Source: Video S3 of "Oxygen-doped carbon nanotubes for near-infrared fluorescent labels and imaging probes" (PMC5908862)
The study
The authors make oxygen-doped single-walled carbon nanotubes by treating a thin nanotube film with UV light and ozone, and test them as near-infrared fluorescent labels in an immunoassay and as imaging probes in live mice.

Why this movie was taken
It is one of three videos cited for non-invasive imaging of the digestive organs after nanotubes are given by mouth. The mice are female BALB/c nude (nu/nu), 6–8 weeks old. Single view: grey is the white-light image of the mouse; colour is the overlaid nanotube fluorescence, apparently running from blue (weak) through green and yellow to red (strong), though no colour key is given. Imaging settings in the Methods: excitation 980 nm, detection beyond about 1080 nm, 200 ms exposure. The caption is only "Video S3", so the oral route is inferred from the text. Time after dosing, frame interval, playback speed and scale are not stated; many frames are duplicates.

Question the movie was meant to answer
Where is nanotube fluorescence seen in the body, and does its position, shape or brightness change over time?

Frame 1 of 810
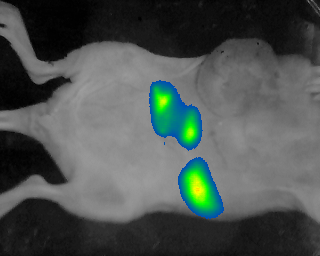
This movie follows the digestive tract of a living nude mouse, seen through its hairless skin. In mice, the stomach lies mainly on the left below the ribs, mixes its contents and releases them through the pylorus into the duodenum and the coiled small intestine. Interstitial cells of Cajal set slow waves in the gut's smooth muscle, and enteric neurons shape contractions that mix or propel the contents; breathing also shifts these organs. The oxygen-doped nanotubes, apparently given by mouth, probably act as a luminal tracer, so their emission should report where gut contents sit rather than the activity of any cell. The movie tests whether this distribution moves or changes.

Right now the tracer occupies separate pockets across the upper to mid abdomen. One compact pocket near the flank holds the strongest signal; if this is a belly-up view, it lies on the animal's left and could be the stomach. Across the midline, two strong centres joined by weaker signal probably mark neighbouring intestinal loops. The gap need not be empty: deep or dilute nanotubes could fall below the display threshold, and tissue scattering blurs organ edges. Brightness therefore mixes tracer amount with depth, and one frame cannot reveal transit or contraction.

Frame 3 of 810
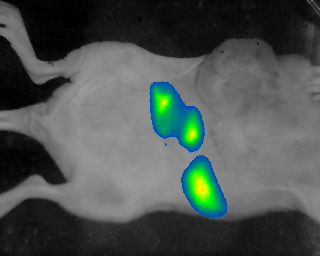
The upper abdominal organs shift headward together, most simply because breathing moves them. The flank pocket moves most, the nearer intestinal pocket about half as far, and the pocket farther toward the tail hardly at all. That gradient fits organs pushed by the diaphragm: in mammals, the diaphragm relaxes and domes toward the chest at expiration, letting the stomach and upper intestine follow, with less displacement farther away. The two sides also draw slightly toward the midline, narrowing the dark gap, as might happen when viscera and flanks recoil.

A whole-body slide would move all the pockets equally, so it fits less well. The pockets keep their outlines, and no tracer visibly passes between them, so this is not transit along the gut. The nearer intestinal pocket's centre strengthens clearly and the flank pocket's only slightly, perhaps because the loop turns or presses closer to the skin; contents gathering in the loop would also fit. A gastric contraction could contribute, but repeated return to the earlier position would favour breathing.

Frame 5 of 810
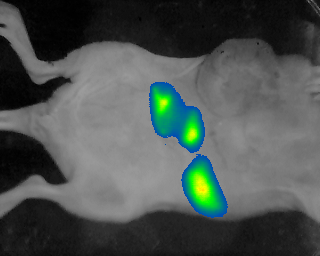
The upper abdominal organs have almost stopped moving. The flank pocket creeps only slightly farther headward and the two intestinal pockets hardly shift, so the larger displacement seen earlier has slowed close to a standstill. If breathing drives it, this slowing fits the end of expiration, when the relaxed diaphragm settles into its domed position and the viscera rest against it until the next breath. No return stroke has appeared yet, so the breathing explanation remains untested.

The facing edges of the flank pocket and the nearer intestinal pocket come marginally closer, but a narrow gap persists. Faint scattered emission crossing the display threshold could account for this, so it is not evidence that contents are passing between the organs. Each pocket keeps its outline, strong centre and nearly the same brightness, which means the tracer stays in place within the lumen, with no visible contraction ring or transit.

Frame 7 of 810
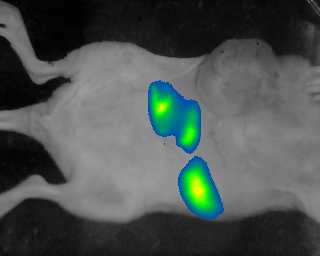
The upper abdominal organs now swing back toward the tail, the return stroke that the breathing explanation was waiting for. The flank pocket travels farthest, the nearer intestinal pocket a little over half as far and the far pocket least, much the same gradient as the headward shift. The diaphragm has probably contracted and flattened at inspiration, pushing the stomach and upper intestine tailward. The body wall agrees: the flank skin beside the pocket, which drew in during the headward shift, bulges outward again now, as displaced viscera would make it do. One reversal supports breathing but does not establish its rhythm.

The intestinal loops also change individually. The nearer loop's strong centre weakens while its outline lengthens away from the midline, and the far loop's centre strengthens and shifts slightly toward the midline. Loops that tilt or sink as the diaphragm presses on them could produce this, but local wall contraction mixing the contents is also possible. The flank pocket keeps its strong core, so no emptying is evident.

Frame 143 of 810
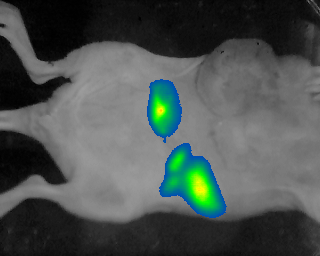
The intestine has carried a bolus across the midline, a lasting change beyond the recurring headward-tailward swing, which by repeating now supports breathing. The nearer loop first gathers its tracer into a strong, compact centre. Its contents then stretch toward the flank pocket as a slanting column, split into two centres joined by weaker signal, and run on into a loop against the flank pocket's tailward, inner side. The new loop brightens as the old one fades, while the total signal changes little, so the same contents have probably moved rather than one loop sinking as another surfaced. The transfer takes about ten breaths. Circular muscle closing behind the contents, as in peristalsis, would do this. If the flank pocket is stomach, the path fits passage from duodenum toward left-sided jejunum, though a loop that swung sideways while emptying would look similar.

The old loop lets a weak thread linger near the midline, which then also fades. The new loop now holds two centres, the larger becoming shorter and more separate over the last breath, as segmenting contractions could cause. The far loop keeps its place and forms a single oval with a stronger centre. The flank pocket stays bright, so it shows no clear emptying; where it meets the new loop, blurred overlap need not mean a connection.

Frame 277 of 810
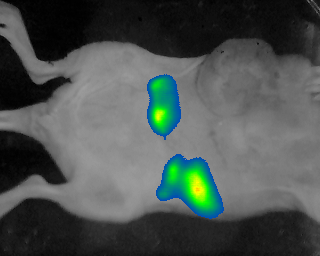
The intestinal loop beside the flank pocket now works rhythmically, shuttling its contents back and forth. Its outer part and its midline part brighten and fade repeatedly, largely in alternation, with a cycle of about six breaths, while the loop as a whole loses little tracer. Circular muscle probably squeezes one part and then the other, as in segmentation, which mixes food more than it advances it. Rhythmic segmentation has been imaged through the body wall of anaesthetized mice (PMC7966380). Breathing explains this poorly, because its swing is much faster and the flank pocket shows no such slow cycle. At this moment the midline part is the fuller one. A faint strand reaches toward the midline and disappears several times, so contents may briefly leave at that end.

The far loop has lengthened outward and gained a slight waist between two centres. Its main centre has moved a little toward the midline and pulses about twice per cycle of the other loop. A second centre at the outer end appears, fades and returns, so it is not yet a lasting pool. The flank pocket keeps its outline and strong core and so again shows no clear emptying.

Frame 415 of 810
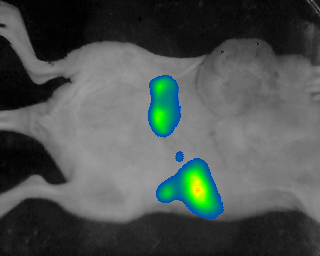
The intestinal loop beside the flank pocket keeps up its rhythm of filling and emptying. Its outer part has dimmed and refilled several times at nearly equal intervals of about six breaths, with the outer filling just before this moment the strongest so far. The loop is now dimming again: the midline side has lost its centre, the outer lobe weakens, and a weak tip toward the midline pinches off as a small spot. Because earlier dimmings all reversed, this one is probably another phase of the rhythm rather than proof of emptying. Circular muscle has probably closed the middle of the loop and pushed contents to both sides, as segmentation does, though tilt of the loop could contribute. The midline tip has also detached and rejoined more than once. Beneath the cycles, the midline part refills less each time, so some tracer may already have left or spread too thin to detect.

The far loop keeps its waist and two centres. Its main centre still pulses but is weaker on average, while the outer one is stronger, so they are more even, suggesting continued mixing. The flank pocket again shows no clear emptying.

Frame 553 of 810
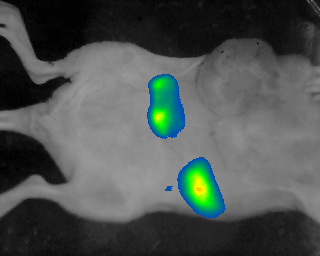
The intestinal loop beside the flank pocket loses most of its tracer, in steps rather than all at once. Its midline part stays nearly empty through this interval, while its outer lobe goes dark and refills repeatedly, most refills weaker than those before. Now it is dark again: over the last breath a weak stub on the flank pocket separates and shrinks to a speck. Rhythmic contractions have probably squeezed contents onward or spread them below the display threshold, though a loop sinking behind its neighbour would also fit. The flank pocket keeps a smooth outline and strong core without the loop, which fits a separate reservoir, possibly the stomach, that still shows no clear emptying.

The far loop gains signal meanwhile. Its midline end broadens headward and sends out a small tip toward the midline; once, a faint spot appears in the gap just before that tip forms beside it. The outer centre is also stronger, while the main centre keeps pulsing without a lasting change. Contents may therefore be passing from the emptying loop to the far one through a segment too deep or dilute to see, but the spot is the only hint of a crossing, so the route stays a guess.

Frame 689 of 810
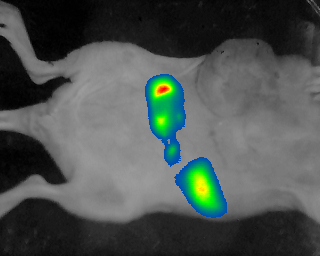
The intestine fills the far loop's outer end and gains a short segment near the midline, two changes that begin together. The loop beside the flank pocket refills briefly, and its signal shifts headward and toward the midline. Within about one breath a small segment lights up across the gap, joined to the far loop by a thin neck, while the loop's own stub shrinks. Peristalsis probably pushed contents across the midline toward the far loop, although an overlapping loop sliding into view could mimic this. In the same few breaths the outer centre brightens sharply; it then grows in waves until it shines more strongly than the flank pocket's core. More contents may be arriving there than leave, though a loop rising toward the skin would also brighten. The midline centre keeps pulsing without a matching loss, so transfer within the far loop alone does not explain the gain.

The midline segment persists through many breaths. A weak bridge between it and the flank pocket forms and breaks several times, most recently over the last breath, as the segment's centre strengthens. Circular muscle may be squeezing the bridge's contents into the segment, but the bridge does not prove a shared lumen. The flank pocket's core is nearly unchanged, again showing no clear emptying.

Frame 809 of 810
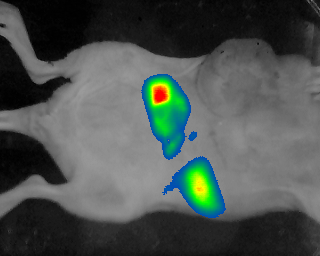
The intestine gathers still more contents in the far loop. Its outer centre has spread to more than three times its earlier strong area, toward the midline, and now tops the display scale, so further brightening there could not be read. The midline centre persists for much of the interval, then fades into a broader, weaker band. A loop rising toward the skin would also look brighter.

New tracer also travels along the far loop's headward side. The midline segment's centre lengthens and moves away from the midline until it reaches this side, where a bulge brightens over about four or five breaths; the bulge later lies beside the outer centre. This looks like a bolus moving outward through an adjoining segment, probably by peristalsis, although weak signal was already present where the bulge formed. The midline segment then refills, and over the last breath its neck widens into the far loop. A small spot just headward of it flickers in and out, probably a thin or deep segment near the detection threshold.

The loop beside the flank pocket still sends out a weak tailward tongue that comes and goes, present again in the last step, so it is faintly refilling or surfacing rather than lost. The pocket's core hardly changes: to the end, the intestine rearranges while the possible stomach shows no clear emptying.

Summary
Gut smooth muscle, paced by interstitial cells of Cajal and shaped by enteric neurons, mixes and propels the contents that the swallowed nanotubes probably label. Breathing adds a shared swing: organs moved headward over frames 1–5 and back by frame 7, with the flank skin bulging as they went tailward. The swing recurs about every 6 frames throughout. Beyond it, the intestine moved its contents. Over about frames 43–101 the loop nearest the midline emptied across the midline into a loop beside the flank pocket, possibly the stomach, while total signal changed little. That second loop then filled and emptied rhythmically, about every 36–40 frames, with its two parts largely alternating. It lost most of its tracer between about frames 411 and 527, in weakening cycles, and flickered faintly to the end.

The far loop developed an outer centre that came and went from about frame 207, rose sharply at frames 621–631, then grew to the top of the display scale. Just then, signal beside the flank pocket shifted across the midline into a segment joined to the far loop. From about frame 745 to 777 that segment's centre moved along the far loop's headward side and a bulge brightened there. The flank pocket's core hardly changed.

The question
Nanotube fluorescence lies in the upper to mid abdomen, in a flank pocket that is probably stomach and in loops that are probably intestine. Its position, shape and brightness change over time: the movie answers that part clearly. Frames 1, 5 and 7 show the reversible swing; frames 23, 55, 71 and 101 follow the passage across the midline; frames 411, 455, 487 and 527 show the second loop's cycles and loss; frames 621, 631, 763, 777 and 809 show the late filling.

It answers only partly which organs these are. The paper's two other videos also show a bright pocket fixed at this flank beside changing loops, which supports stomach without proving it. Contents very probably moved along the gut, but depth, tilt and overlap can mimic transit, and without a frame interval no rate can be given.

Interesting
First, the early passage across the midline looks like one bolus: it gathers, stretches, divides and arrives as its source fades. I am fairly sure that contents moved, less sure that no loop swung with them. Ultrasound or a second view would separate the two.

Second, the loop beside the flank pocket cycles about once per six breaths, while the far loop's main centre pulses about twice as often and the flank pocket shows no such cycle. I am fairly sure that the rhythm is not breathing; that it is segmentation is probable. Rhythmic segmentation at about 0.38 Hz was imaged in anaesthetized mice (PMC7966380), but true frame times are needed for comparison. Atropine or loperamide should alter a muscle-driven rhythm while breathing persists.

Third, the flank pocket stays steady while tracer-bright intestine rearranges and total detected signal rises late in the movie. The added signal may be tracer coming from deep, undetected segments or loops rising toward the skin; a stomach that empties as it mixes unseen tracer forward is less easily excluded than a steady reservoir is confirmed. Longer imaging, then dissection with imaging of the exposed gut, would identify the organ and measure emptying.

